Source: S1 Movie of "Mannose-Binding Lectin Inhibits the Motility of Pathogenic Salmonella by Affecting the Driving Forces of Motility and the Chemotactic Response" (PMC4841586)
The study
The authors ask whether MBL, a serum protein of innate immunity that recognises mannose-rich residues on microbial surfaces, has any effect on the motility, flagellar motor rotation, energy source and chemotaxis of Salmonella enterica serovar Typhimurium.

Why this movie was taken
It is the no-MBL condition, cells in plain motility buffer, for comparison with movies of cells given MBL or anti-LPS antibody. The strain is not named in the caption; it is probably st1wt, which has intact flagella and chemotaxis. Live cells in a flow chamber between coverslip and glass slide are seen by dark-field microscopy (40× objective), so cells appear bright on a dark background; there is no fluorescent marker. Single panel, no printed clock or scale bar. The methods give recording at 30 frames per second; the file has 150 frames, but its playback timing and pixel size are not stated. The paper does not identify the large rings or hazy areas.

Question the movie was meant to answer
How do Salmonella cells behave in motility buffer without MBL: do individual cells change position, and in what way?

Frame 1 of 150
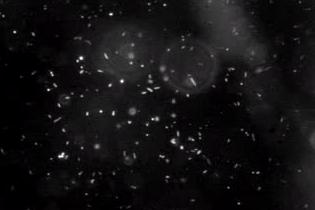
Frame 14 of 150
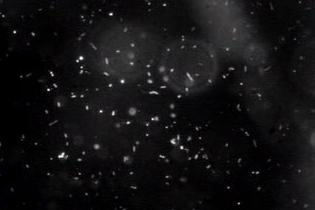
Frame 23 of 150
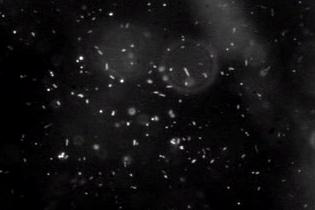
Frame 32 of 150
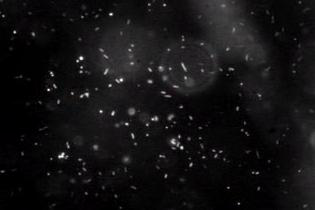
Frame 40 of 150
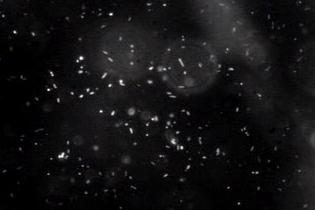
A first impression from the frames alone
A cell that does not travel turns one way through nearly a right angle, as if hinged at one pole. Seen: the rod stands upright in frames 1-14, leans progressively in frames 32, 47, 62 and 77, is close to horizontal by about frames 100-115 and stays so to the end. The sense is clockwise with no clear reversal, and the turning seems to slow late. The dot beside it stays fixed. The rod's centre shifts by less than half a body length, roughly as expected if its upper end were pinned. The notes do not report this. Inference: (a) a pole-attached cell swings downstream like a weathervane in the weak shared drift, which would explain the slowing; (b) a weak or partly blocked flagellar motor turns it; (c) Brownian rotation about a single bond. Option (a) would make attached cells internal flow sensors. Option (b) would mean some still cells have live motors.

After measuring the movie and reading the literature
One end-pinned bacterium swings toward the drift
In one movie, one Salmonella cell held at one end swings through about 75 degrees and finishes pointing roughly the way nearby particles drift; fluid drag is the likeliest cause but was not tested.

Untested first: the cause could not be checked. No movie has a sealed chamber or stopped motors, drift at the rod's depth is unknown, and no second clean case was found in S1 or S2.

What is seen, in one cell: a short bright rod just right of a fixed dot stays in place but turns clockwise by about 75 degrees, from nearly upright to nearly level. One pole stays put to 0.06 pixel while the opposite pole sweeps 4.5 pixels and the centre 2.2. The rod is alone for the first 61 degrees; frames where swimmers touch it (113-142) were left out, so that stretch is unmeasured. Small reversals occur between neighbouring frames, but every pair 20 or 40 frames apart shows further turning. Directed turning beats random wandering, which predicts only 13-18 degrees. The reported late slowing is not secure: constant turning fits equally well once correlated noise is modelled.

What may turn it is inference. Out-of-focus objects creep mostly leftward: 8 of 8 fitted blobs have a leftward component, and 15 of 18 blurred tracks go left in a second tracking. The rod's free end finishes pointing left, at about 174 degrees. Drag on a rod hinged at one end would need a drift of 2.9-4.1 pixels per 100 frames; the two nearest blobs give 2.2-2.5 and 3.9-4.3. I favour a passive weathervane for this cell, at about 55%.

Several measurements go against it. The fitted resting angle is 195 degrees, and only 3 of 8 blob directions lie within its allowed range. Blob speeds vary from about 1 to 8, and one blob reverses between trackings. The rod's smoothness matches drag by the fluid for two blobs but fails about 13-fold for the nearest. Three other attached rods hold their angle until neighbours arrive, and one turns toward upright instead. A weak motor or slow slippage of bonds therefore remain open.

The clock is unreliable: four opening frames are identical, about every sixth source frame is missing, and swimmers appear far slower than the paper's 33 um/s.

The paper cites this movie only for swimming fraction. Orientation of attached bacteria relative to flow is already familiar; the nearest paper opened is PMC12802323. What remains is one example of probably ordinary mechanics, and a caution that this chamber had residual drift.

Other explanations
1. Weak or obstructed flagellar motor, or thrust from the cell's own flagella: about 25%. For: constant-rate turning ties (AIC difference 0.8); live motile culture; low rotational noise; the rod at (54,86) does not follow the drift. Against: under a quarter turn in about 6 s nominal versus about 8 Hz for tethered cells (Fig 2e). No motor test is possible here.
2. Slow creep of a multi-bond attachment under drag: about 12%. For: bacteria on glass hold by tethers that detach and re-attach (PMC5491521); would explain low noise. Against: the rate is near that of a frictionless hinge.
3. Brownian turning about one bond: about 5%. Against: 75 deg versus 13-18 deg RMS, AIC worse by 19.
4. Nudging by swimmers or image artefact: about 3%. Most of the turn precedes contact; the fixed dot shows about 0.02 px lag-1 SD and no net drift. Stirring by swimmers at a distance was not tested.

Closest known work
Nearest opened: PMC12802323 (passages): surface-attached Pseudomonas in imposed flow, flagellum upstream or downstream; same idea of a held cell and flow direction, but strong controlled flow and flagellar bending. PMC3683016 (passages): E. coli on type I pili in a flow chamber; pili align with flow; no rigid-rod swing in the passages read. PMC6581867 (passages): attached Caulobacter scored for orientation relative to flow. PMC5491521 (passages): cocci on glass vibrating on reversible tethers; no swing. PMC12285247 (abstract only): non-motile Pseudomonas align with flow. Left as new: only this single instance, in an uncontrolled drift in a Salmonella motility chamber; no new mechanism.

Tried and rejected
Saturating versus straight fit: strong preference in a check vanished with correlated noise. Automated angle surveys listed 40 and 12 elongated entries with many large 'turns'; montages show many are neighbours entering the window, so no statistic was taken and no denominator of pole-pinned rods is known. A first survey returned nothing.
Smoothness as support: agrees for 2 blobs, fails 13-fold for the nearest; dropped as main evidence.
Force argument for a motor: at nominal 30 fps and a guessed 0.375 um/px the rod's noise looks too small for a free hinge. But drifting blobs also diffuse only about 0.008-0.046 um2/s and swimmers move about 6 um/s against 33 um/s in the paper; 94% of detections link within 2.2 px (control 48%), so fast swimmers were probably not simply lost. Clock and/or scale are uncertain; absolute forces are not claimed.

